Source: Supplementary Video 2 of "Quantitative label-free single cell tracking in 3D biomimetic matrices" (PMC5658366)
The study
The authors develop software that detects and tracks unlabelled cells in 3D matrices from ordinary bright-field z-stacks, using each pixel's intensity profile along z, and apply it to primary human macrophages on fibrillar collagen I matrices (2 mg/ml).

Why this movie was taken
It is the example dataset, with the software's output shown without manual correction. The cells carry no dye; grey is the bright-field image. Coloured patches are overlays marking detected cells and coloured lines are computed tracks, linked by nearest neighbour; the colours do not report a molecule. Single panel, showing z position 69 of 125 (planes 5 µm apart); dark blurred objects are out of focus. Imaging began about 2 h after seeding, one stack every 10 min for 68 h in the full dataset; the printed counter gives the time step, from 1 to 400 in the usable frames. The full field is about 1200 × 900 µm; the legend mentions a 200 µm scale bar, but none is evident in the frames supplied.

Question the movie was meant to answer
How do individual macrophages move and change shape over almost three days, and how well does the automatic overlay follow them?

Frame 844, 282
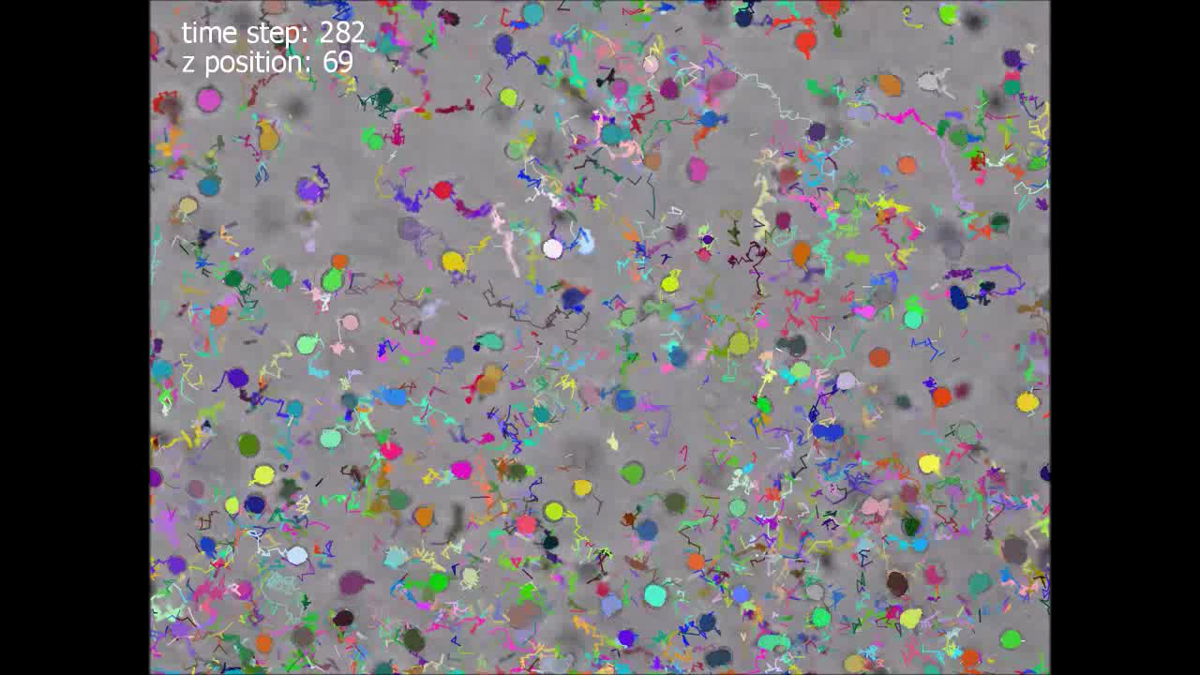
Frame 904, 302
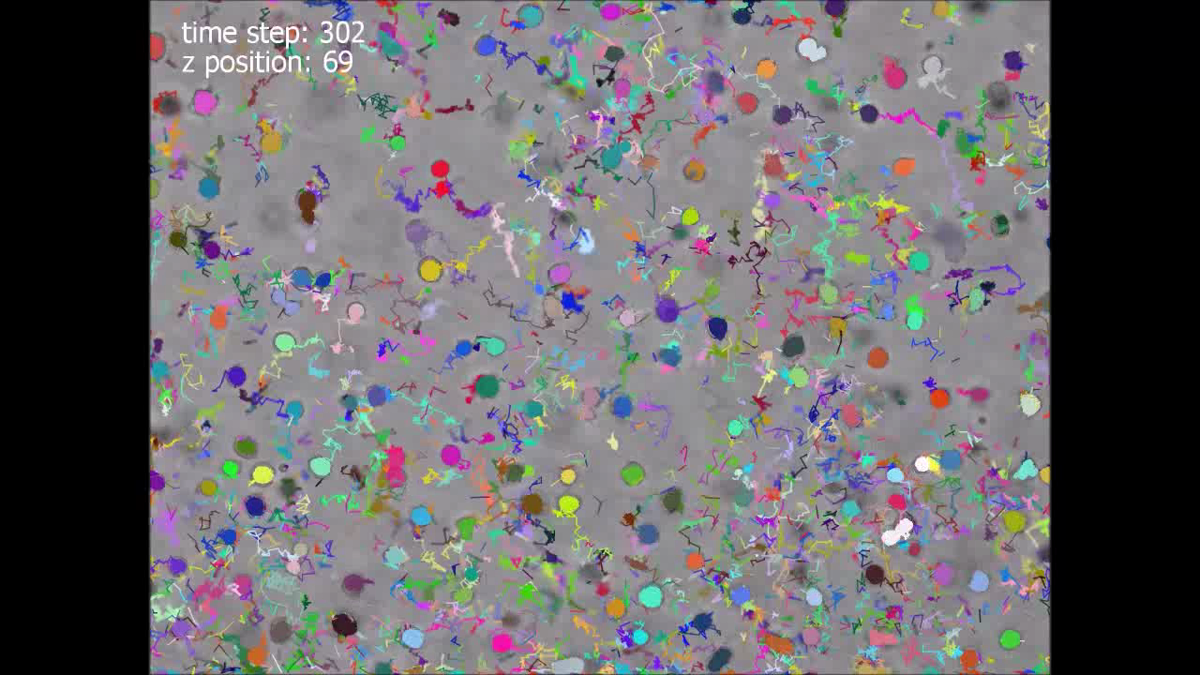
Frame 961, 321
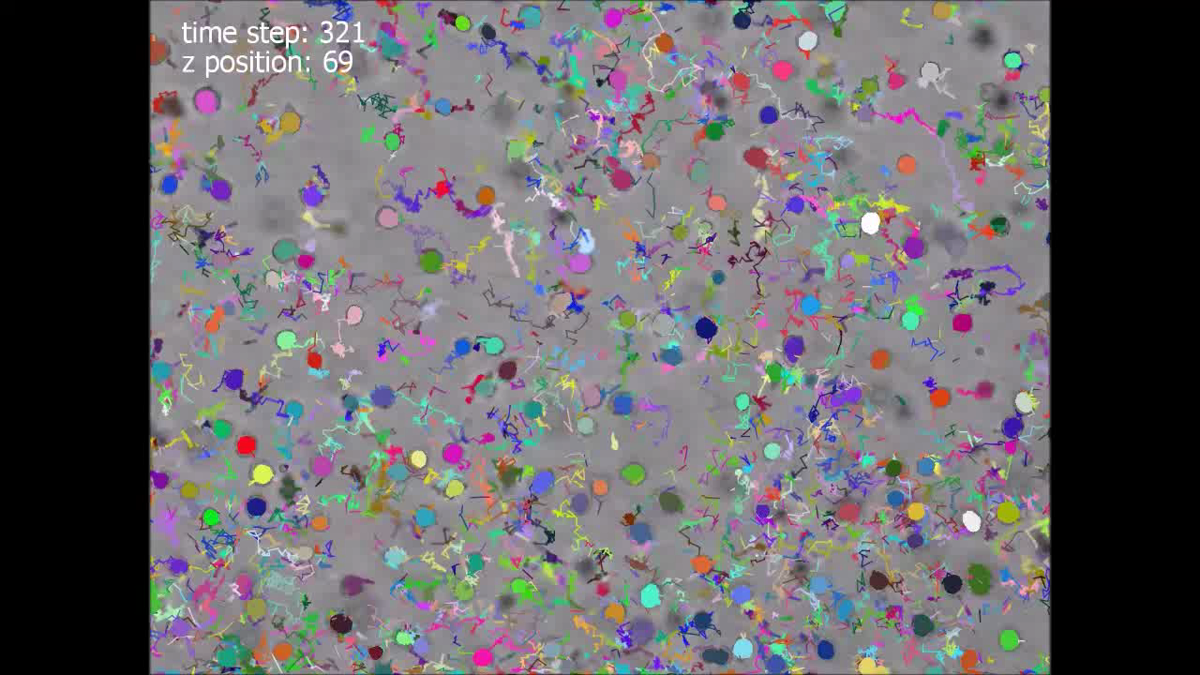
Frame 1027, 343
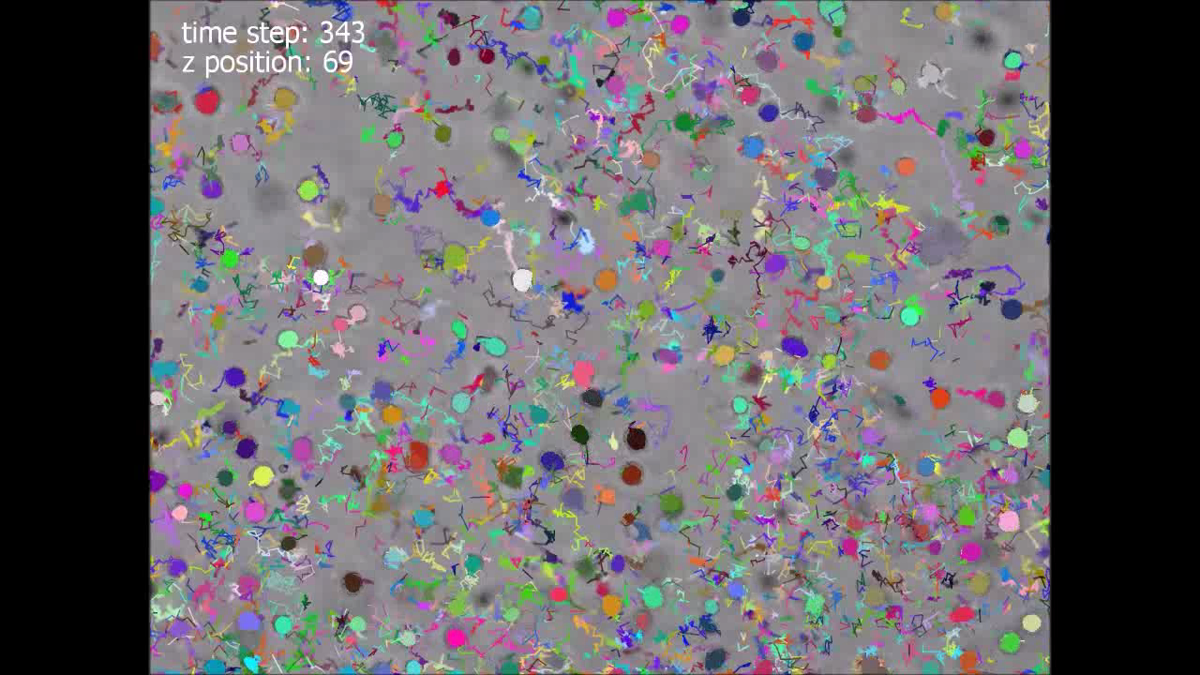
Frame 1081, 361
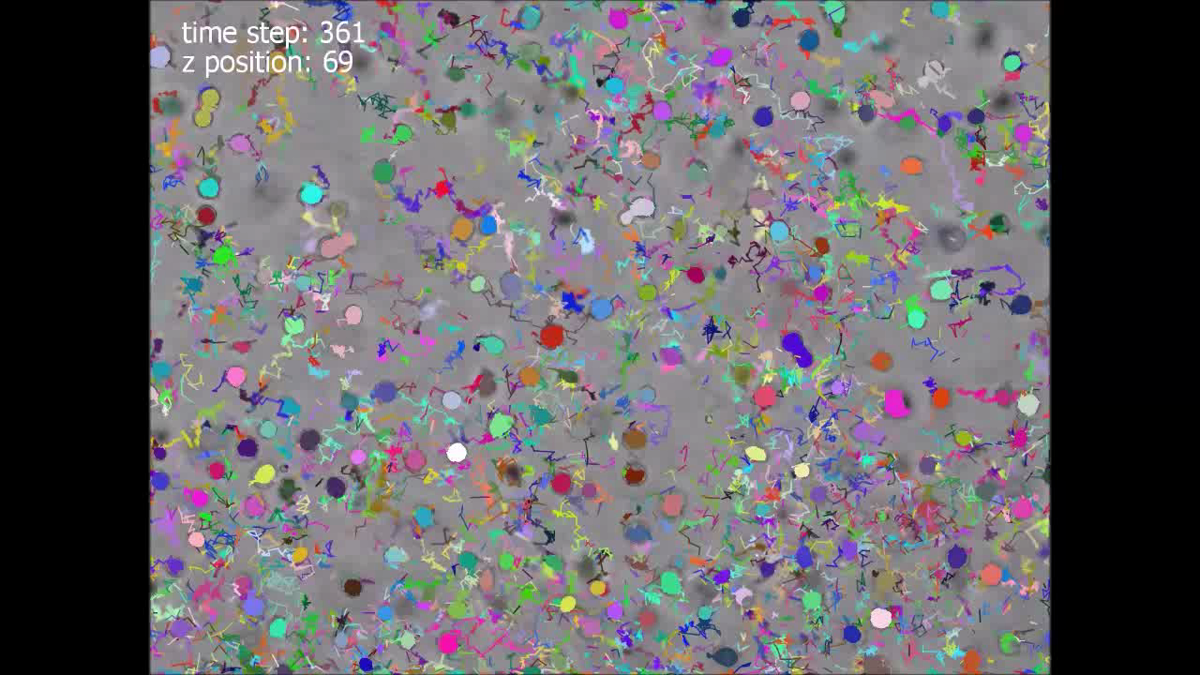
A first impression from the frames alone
A slow, nearly straight creep from one static macrophage to another over more than 15 h. Seen: from about clock 282 a slightly defocused body leaves a static round cell and moves toward the edge at a small, regular pace. It covers roughly 45 µm by clock 343 and leaves one thick, almost straight track with no obvious pause or reversal. By about clock 389–400 its patch overlaps a second round cell that had also stayed put. The notes describe movement as pauses and bouts with kinked paths, so this looks like a different mode. Known: confined or mesenchymal migration along an aligned fibre or through a self-made path can be slow and persistent. Inference: the cell may be following a fibre bundle strained between two anchored cells, or a cue from the second cell. A cell steadily changing depth, or pulled passively by gel strain, could look the same.

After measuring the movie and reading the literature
The "steady creep" is stop-and-go movement
A macrophage that seemed to glide evenly from one resting cell to another really moved in two clear bursts and one doubtful small step, with hours of near-standstill between them, and it was not shown to reach the second cell before other cells crowded in.

What could not be tested comes first. Only one of 125 planes is supplied, collagen cannot be seen in bright field, and there are no beads. So the cause of this cell's direction and of its pauses is open.

What is seen: a single patch leaves the side of a resting macrophage at clock 277 and moves about 53-55 µm by clock 382, almost all towards a second resting cell. The first reader's displacement is right. The even pace is not. A space-time image is a staircase. The cell advances about 1.7 µm per 10-min step, nearly stands for about five hours, advances again at about 2 µm per step, nearly stands for about four hours, then makes a small last step that rests on few points. This description beats a straight line by 160 BIC units. Constant speed along the cell's own path with its own noise would put at most 41% of the path in the busiest quarter of intervals; the cell shows 58%.

How special is it? Of 55 other displaced tracks, 53 are more uneven than constant speed, 29 have a pause of about three hours or longer, and 6 are at least as straight. Long pauses are therefore common but not universal, and this cell is not a separate mode. These tracks come from overlay colours and may include swaps. The test shows uneven speed and does not by itself prove distinct moving and resting states.

Did it reach the second cell? The gap shrinks at every stage, from 78 to 34 µm, which speaks for some directional cue. But at the last clean stage it is still 34 µm away, centre to centre, and drifts slightly back. Then other cells crowd in, and the final brown patch covers both bodies. Before clock 277 the mover and the first resting cell share one identity. The paper warns of just such errors.

Could the gel have dragged it? Both resting cells drift only about 1 µm per 100 steps, and their small motions do not follow the mover (r = -0.21 and 0.08). Strain limited to the gap remains possible.

The source paper does not discuss this cell, but Fig. 3D plots another macrophage whose path alternates runs and dense knots and whose speed rises and falls throughout. A second study found most macrophages on collagen stationary and a minority moving randomly. This is an ordinary mobile macrophage. The lesson is practical: a track line drawn without time hides pauses.

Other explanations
1. Steady creep along a fibre or self-made path. Tests: pace and pauses (run, against); fibre imaging (cannot be run). FOR: fairly straight course. About 3%. Fibre guidance of the separate bouts stays open.
2. Passive pull by gel strain between the two resting cells. Tests: neighbour motion (run); bead motion (cannot be run). Starting cell SD about 1 px over 125 steps, drift about 1 µm per 100 steps, r = -0.21 with the mover's 5-step displacement. Second cell SD 2.3 px in x, drift 0.8 µm per 100 steps, r = 0.08. Against, but strain confined to the gap is not excluded. About 3%.
3. Attraction to the second cell. FOR: gap falls from 78 to 34 µm, monotonic over six segments. AGAINST: one case, stalls of hours, slight backward slope at the end. Cue not testable. About 5% as the main cause; could contribute to direction.
4. Several cells joined in one track. Likely before clock 277 and after 383; unlikely between, where one isolated body is visible in the sampled frames, with brief merges near clock 361-362. About 4%.
5. Field drift: excluded as main cause by both resting neighbours.

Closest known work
Nearest: PMC5658366 (source, opened): same dataset; Fig. 3D plots run-and-dwell motion and fluctuating speed for one macrophage. Left as new here: only the description of this one cell, including its stop about 34 µm short.
PMC6478854 (opened, passages): on collagen without myofibroblasts, 73% of 82 macrophages were stationary and 27% moved randomly; contracting myofibroblasts attract them, faster than passive dragging. Same: macrophages on fibrillar collagen, resting and moving fractions. Differs: no contractile fibroblast here, and these figures describe fractions of cells, not pauses within one cell.
PMC10110959 (opened, passages): mouse dendritic cells switch between slow-diffusive, slow-persistent and fast-persistent modes. Same: switching within one leukocyte. Differs: cell type, 2D tracks, faster.
PMC8956187 and PMC6167950 (search abstracts only, not opened): self-made contact guidance in single cells; macrophage mesenchymal and amoeboid modes by matrix. Leads only.

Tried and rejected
A first patch measure gave an artificial 7.5 px jump at clock 333-334 because patch and bright track had joined; separating them removed that jump and kept the staircase. A first population tracker returned nothing; the simpler one is approximate: it links by colour and distance, misses grey patches and probably includes swaps. My first draft said mobile cells generally share this pause pattern; the count does not allow it, since only 29 of 55 have a pause of about 3 h. My first draft also said the fits gave the same slopes; they agree in order, not in exact values. Literature searches for intermittent macrophage motion gave few direct hits.

